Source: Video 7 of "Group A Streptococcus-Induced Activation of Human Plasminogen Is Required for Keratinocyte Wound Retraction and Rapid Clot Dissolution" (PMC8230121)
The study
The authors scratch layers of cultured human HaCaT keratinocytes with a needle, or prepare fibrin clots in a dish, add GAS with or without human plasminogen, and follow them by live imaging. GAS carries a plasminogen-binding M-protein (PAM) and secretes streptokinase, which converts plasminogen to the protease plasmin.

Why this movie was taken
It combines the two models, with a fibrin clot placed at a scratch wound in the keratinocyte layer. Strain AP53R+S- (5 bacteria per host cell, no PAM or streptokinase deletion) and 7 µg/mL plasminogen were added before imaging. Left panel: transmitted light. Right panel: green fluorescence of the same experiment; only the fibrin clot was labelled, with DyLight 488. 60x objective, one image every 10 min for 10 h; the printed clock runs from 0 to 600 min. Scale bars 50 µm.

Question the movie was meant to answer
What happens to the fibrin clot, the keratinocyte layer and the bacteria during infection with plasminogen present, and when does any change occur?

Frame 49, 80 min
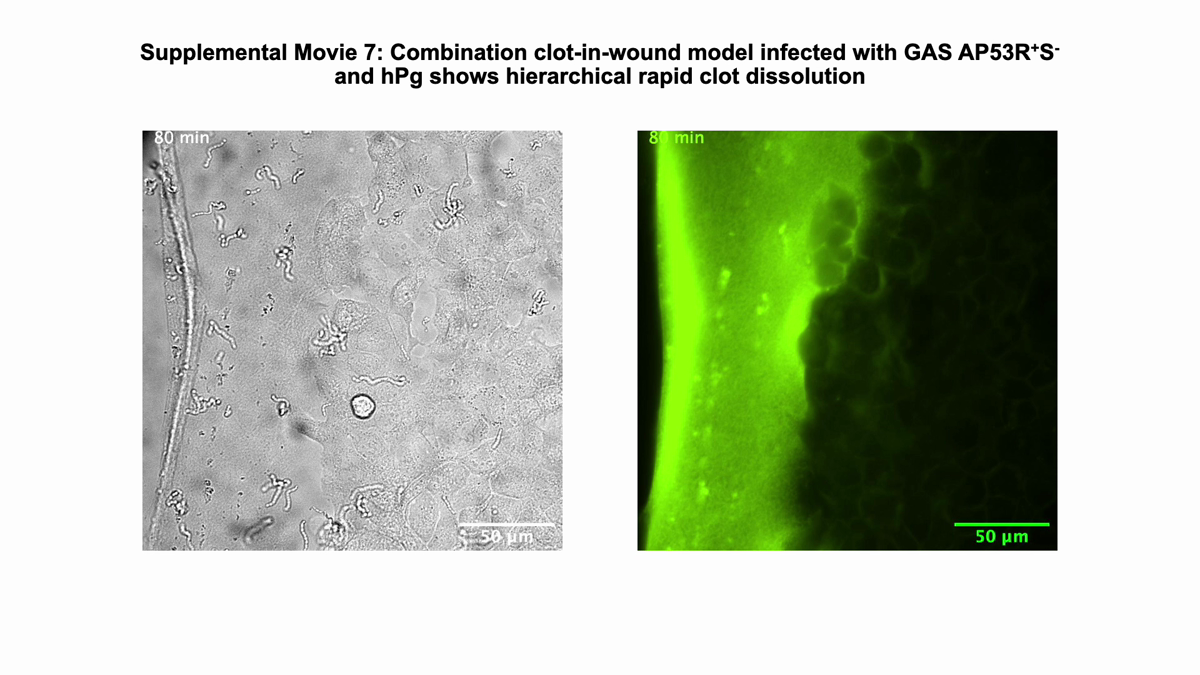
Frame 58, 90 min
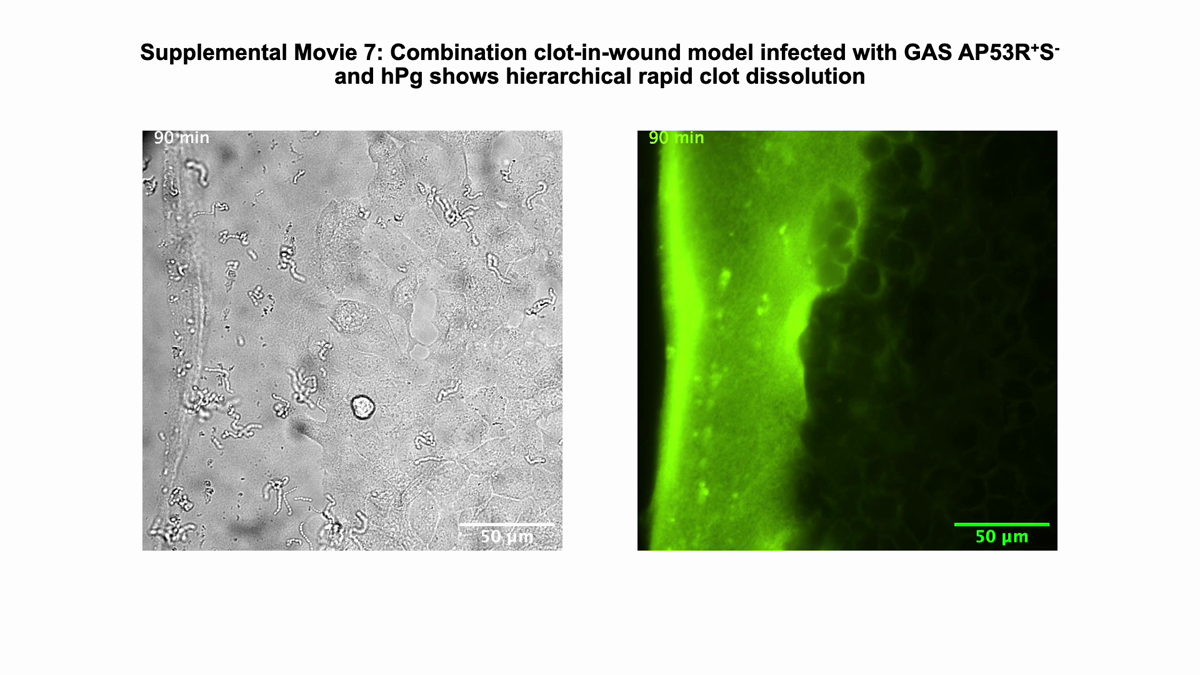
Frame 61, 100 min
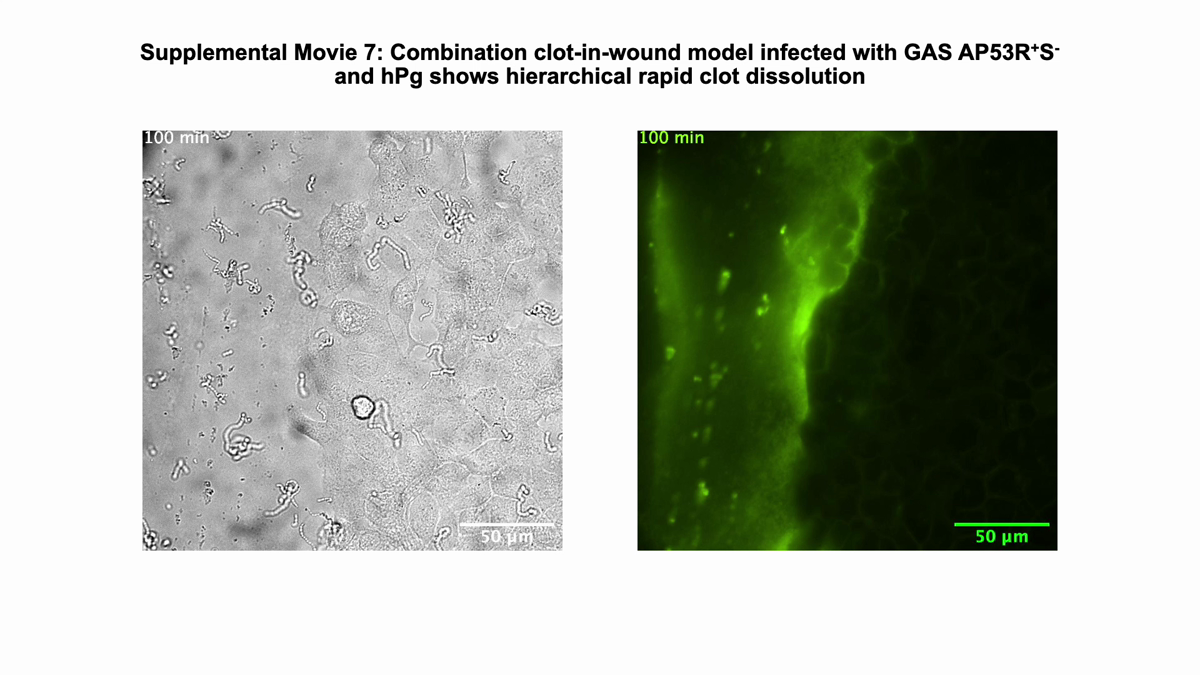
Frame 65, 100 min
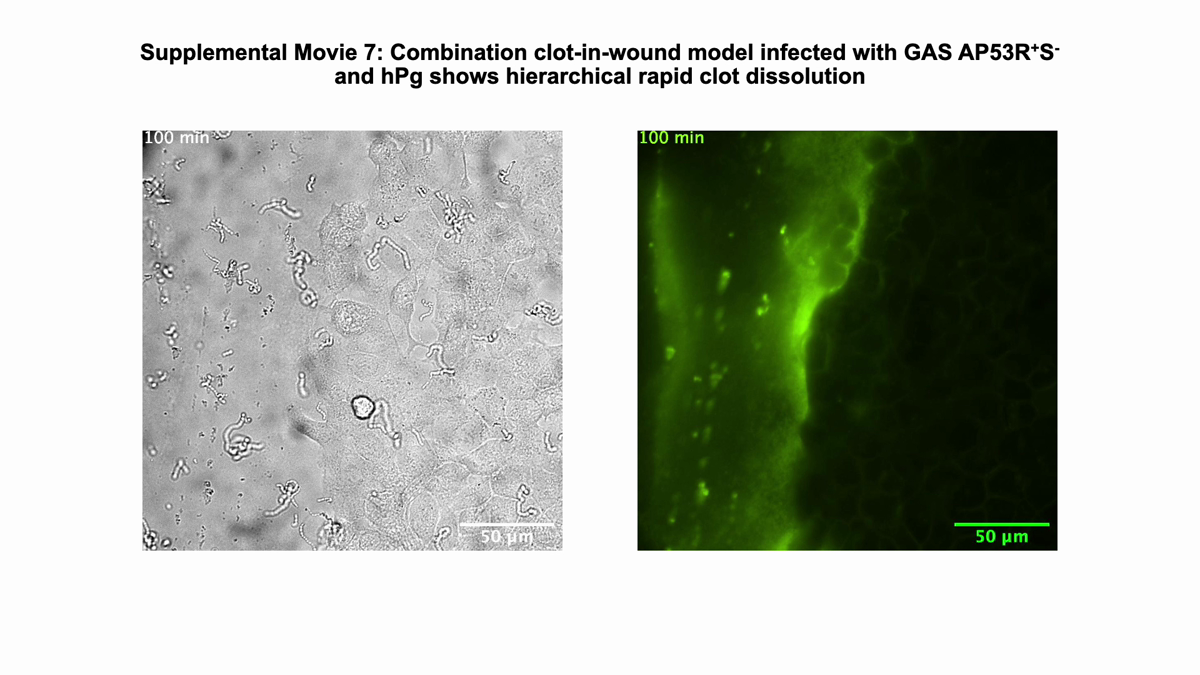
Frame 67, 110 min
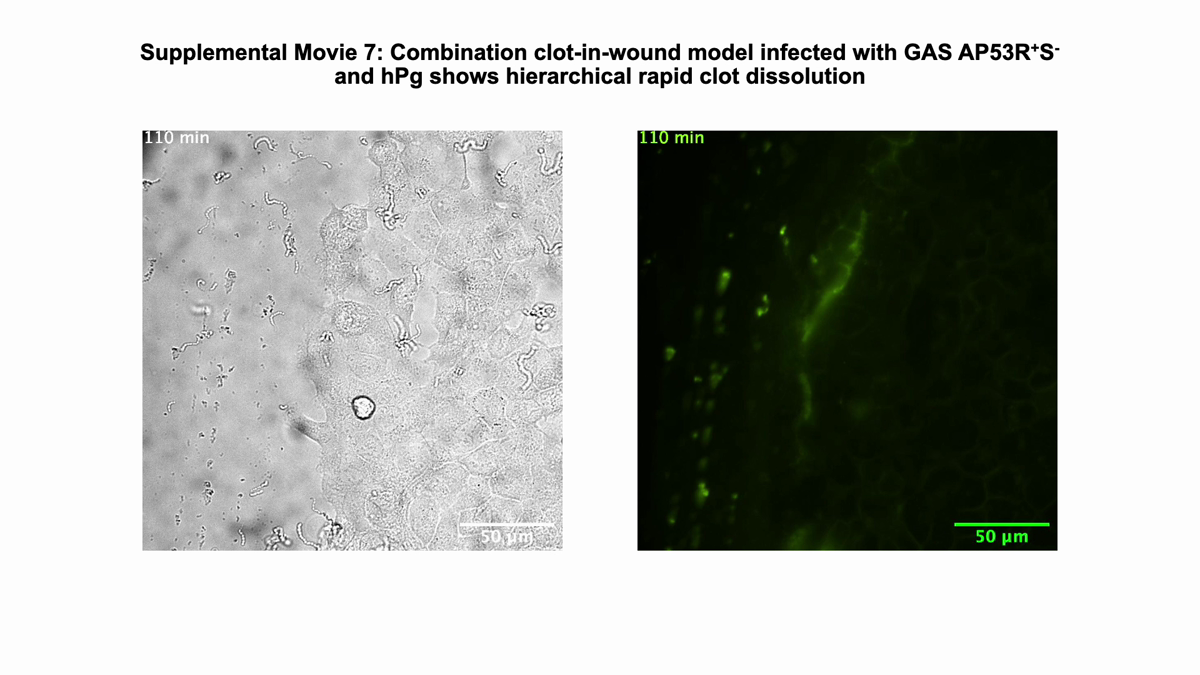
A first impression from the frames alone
The clot fails in a short burst, with fibrin thinning across the field and a rim against the keratinocytes lost last. Frames: the mesh loses little label to 80 min, dims at border and interior by 90 min, is mostly gone at 100 min, and keeps only a thin broken strand along the edge cells at 110 min, which is almost gone at 120 min. At 100 min the interior is dim throughout, and no sharp lysis front is seen crossing inward from the border. Known: cut fibrin exposes lysines that bind more plasminogen. Inference: plasmin acting throughout a permeable mesh fits better than erosion from the border alone. The late rim could be protected by integrin anchorage, greater thickness or keratinocyte plasmin inhibitors. The title card calls the dissolution hierarchical, so the order itself is known to the authors; the distributed kinetics and the cause of the protected rim remain unexplained.

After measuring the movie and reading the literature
Clot dissolves quickly, last beside skin cells
In one filmed dish model of an infected wound, the fibrin clot stayed nearly intact for 80 minutes and then faded within about 30, at a similar pace across most of the field but later in a strip about 50 µm wide along the skin cells, where the mesh also appeared to shift about a micrometre toward the cells.

Untested first. The movie has no z, one image per 10 min and no second clot-in-wound recording. Plasmin, tension and attachment were not measured, so every cause below is inference.

Biology. Streptococci that bind plasminogen and secrete streptokinase turn it into plasmin, which cuts fibrin. The question was whether the clot is eaten in from its edge or fails everywhere, and why a rim by the keratinocytes goes last.

The burst is real. Signal falls 6% over 80 min, then from 93 to 83, 31, 8 and 5 at ten-minute steps. Background and fixed debris do not dim, so this is not bleaching or rescaling. It recurs in 1 of 1 cell-free clots with bacteria and plasminogen and in 0 of 2 controls lacking plasminogen or streptokinase.

The rim is the end of a gradient. At 100 min, 96% of the 80-min signal remains within 5 µm of the cells, 52% at 15-20 µm, 29% at 40-50 µm, and a flat 23-25% beyond. The order near > middle > far holds in 34 of 34 row bands at 100 and 110 min, though in 27 of 34 for the outer step at 90. The plateau argues against a lateral front from the free border. The border does creep inward from about 60-80 min, which could be slow erosion, and a front through depth would be invisible. The first reader's 'plasmin throughout the mesh' is therefore plausible, not shown.

Brightness alone does not explain the rim: the equally bright free ridge keeps 25% against 65%, and matched-brightness pixels keep the gradient. Nor is all cell-associated fibrin protected, as label around edge cells fades from the start. Poor access, plasmin inhibitors and anchorage stay open.

The mesh moves. It is still at 40-50 min (0 of 40 tiles). At 80-90 min, 14 of 15 tracked interior tiles shift toward the cells, and at 90-100 min 9 of 10 tracked rim tiles do, by about 1 µm. Against recoil: the interior cannot be tracked at 90-100 min, the rim shows no net shift at 80-90, weak cell tiles then move the other way, and total label fell in two of three rim regions although one patch brightened. I give recoil even odds.

Source and literature. The paper reports the burst and prints the rim in Figure 9 without comment. 'Hierarchical' there means clot before keratinocytes. Front versus uniform lysis and fast streptokinase penetration are known. What may be new is the cell-side gradient and shift, in one clot. Observation confirmed; interpretation partly supported; modest interest.

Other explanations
A. Greater thickness at the rim as sole cause, 15%. For: rim is bright. Against: the equally bright free ridge lost 75%, the rim 35%; matched-brightness pixels keep the gradient. Density or depth at equal brightness not excluded.
B. Keratinocyte plasmin inhibitors or less plasmin near cells, about 30%. For: a graded 50 µm zone fits a diffusible factor. Against: nothing measured here; searches found no direct test.
C. Integrin anchorage or tension protecting fibrin, about 25%. For: shift toward cells. Against: fine label around edge cells faded from the start, ridge contrast 8.4 at 0, 5.1 at 40, 1.6 at 80 min, so cell contact alone does not protect (focus or bleaching may contribute). A review says external stretch slows lysis but slack single fibres also resist.
D. Poor access because fibrin is tucked between or under cells, about 35%. For: the last strand lies along cell outlines. Untested without z.
E. Erosion sweeping in from the free border, 15%. For: border creeps inward from 60-80 min. Against: interior is no better preserved than the border.
F. Clot floated off or lost focus, 10%. Against: debris, cells and background stay and the label never returns. For: a transient halo outside the border at 100 min, 3 to 15 then 1, fits slumping or released label, and the ridge blurs at 90 min.
G. Bleaching, rescaling or clipping as cause of the burst: excluded.
B-D overlap and do not sum to one.

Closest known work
Nearest: PMC8230121 (source, opened): same movie; burst and timing reported, rim printed but undescribed. Left as new: the measured 50 µm gradient and the mesh shift, in one clot.
PMC11792473 (opened in passages): same group, GAS inside fibrin; delayed then rapid SK-dependent lysis, attributed to amplifying activation. Same burst; no gradient at cells in the passages read.
PMC5547096 (opened in passages): tPA model of front versus uniform lysis; weak fibrin binding gives uniform lysis. Same distinction; no bacteria or cells.
PMC5467299 (opened in passages): review; streptokinase penetrates clots faster than tPA; fibre tension alters lysis. Accounts for the missing front and the idea of tension.
PMC5501595 (opened in passages): lysis fronts in plasma, including with streptokinase; fronts start at the clotting surface.
PMC4831191 (opened in passages): endothelial cells alter nearby fibrin formation and lysis; other cell type, no bacteria.
PMC12283144 (abstract only): lysis begins in dense fibrin and spreads outward, a different order.

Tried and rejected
Rescaling and bleaching as cause: rejected. Stage drift: measured from particles and cells and corrected. Video 5 uniformity: only 5 of 9 blocks had enough bright fibrin, mostly at the right, and that field has no cells and no obvious free border; its dimmest fibrin (base 5-20) did not follow the same fractions, background being a likely reason. Interior displacement at 90-100 min: 0 of 16 tiles trackable. Rim boundary: level-crossings moved by 0-5 px outward, so the edge itself hardly moved. Whole-rim accumulation: rejected, totals fell in two of three regions. Gradient already clear at 90 min: only 27 of 34 bands in the middle step. Videos 6 and 10 were used only for presence or absence of a burst, as both show display or exposure changes. Searches for cell-protected fibrin or recoil found no direct match; they cover titles and abstracts of open papers only.

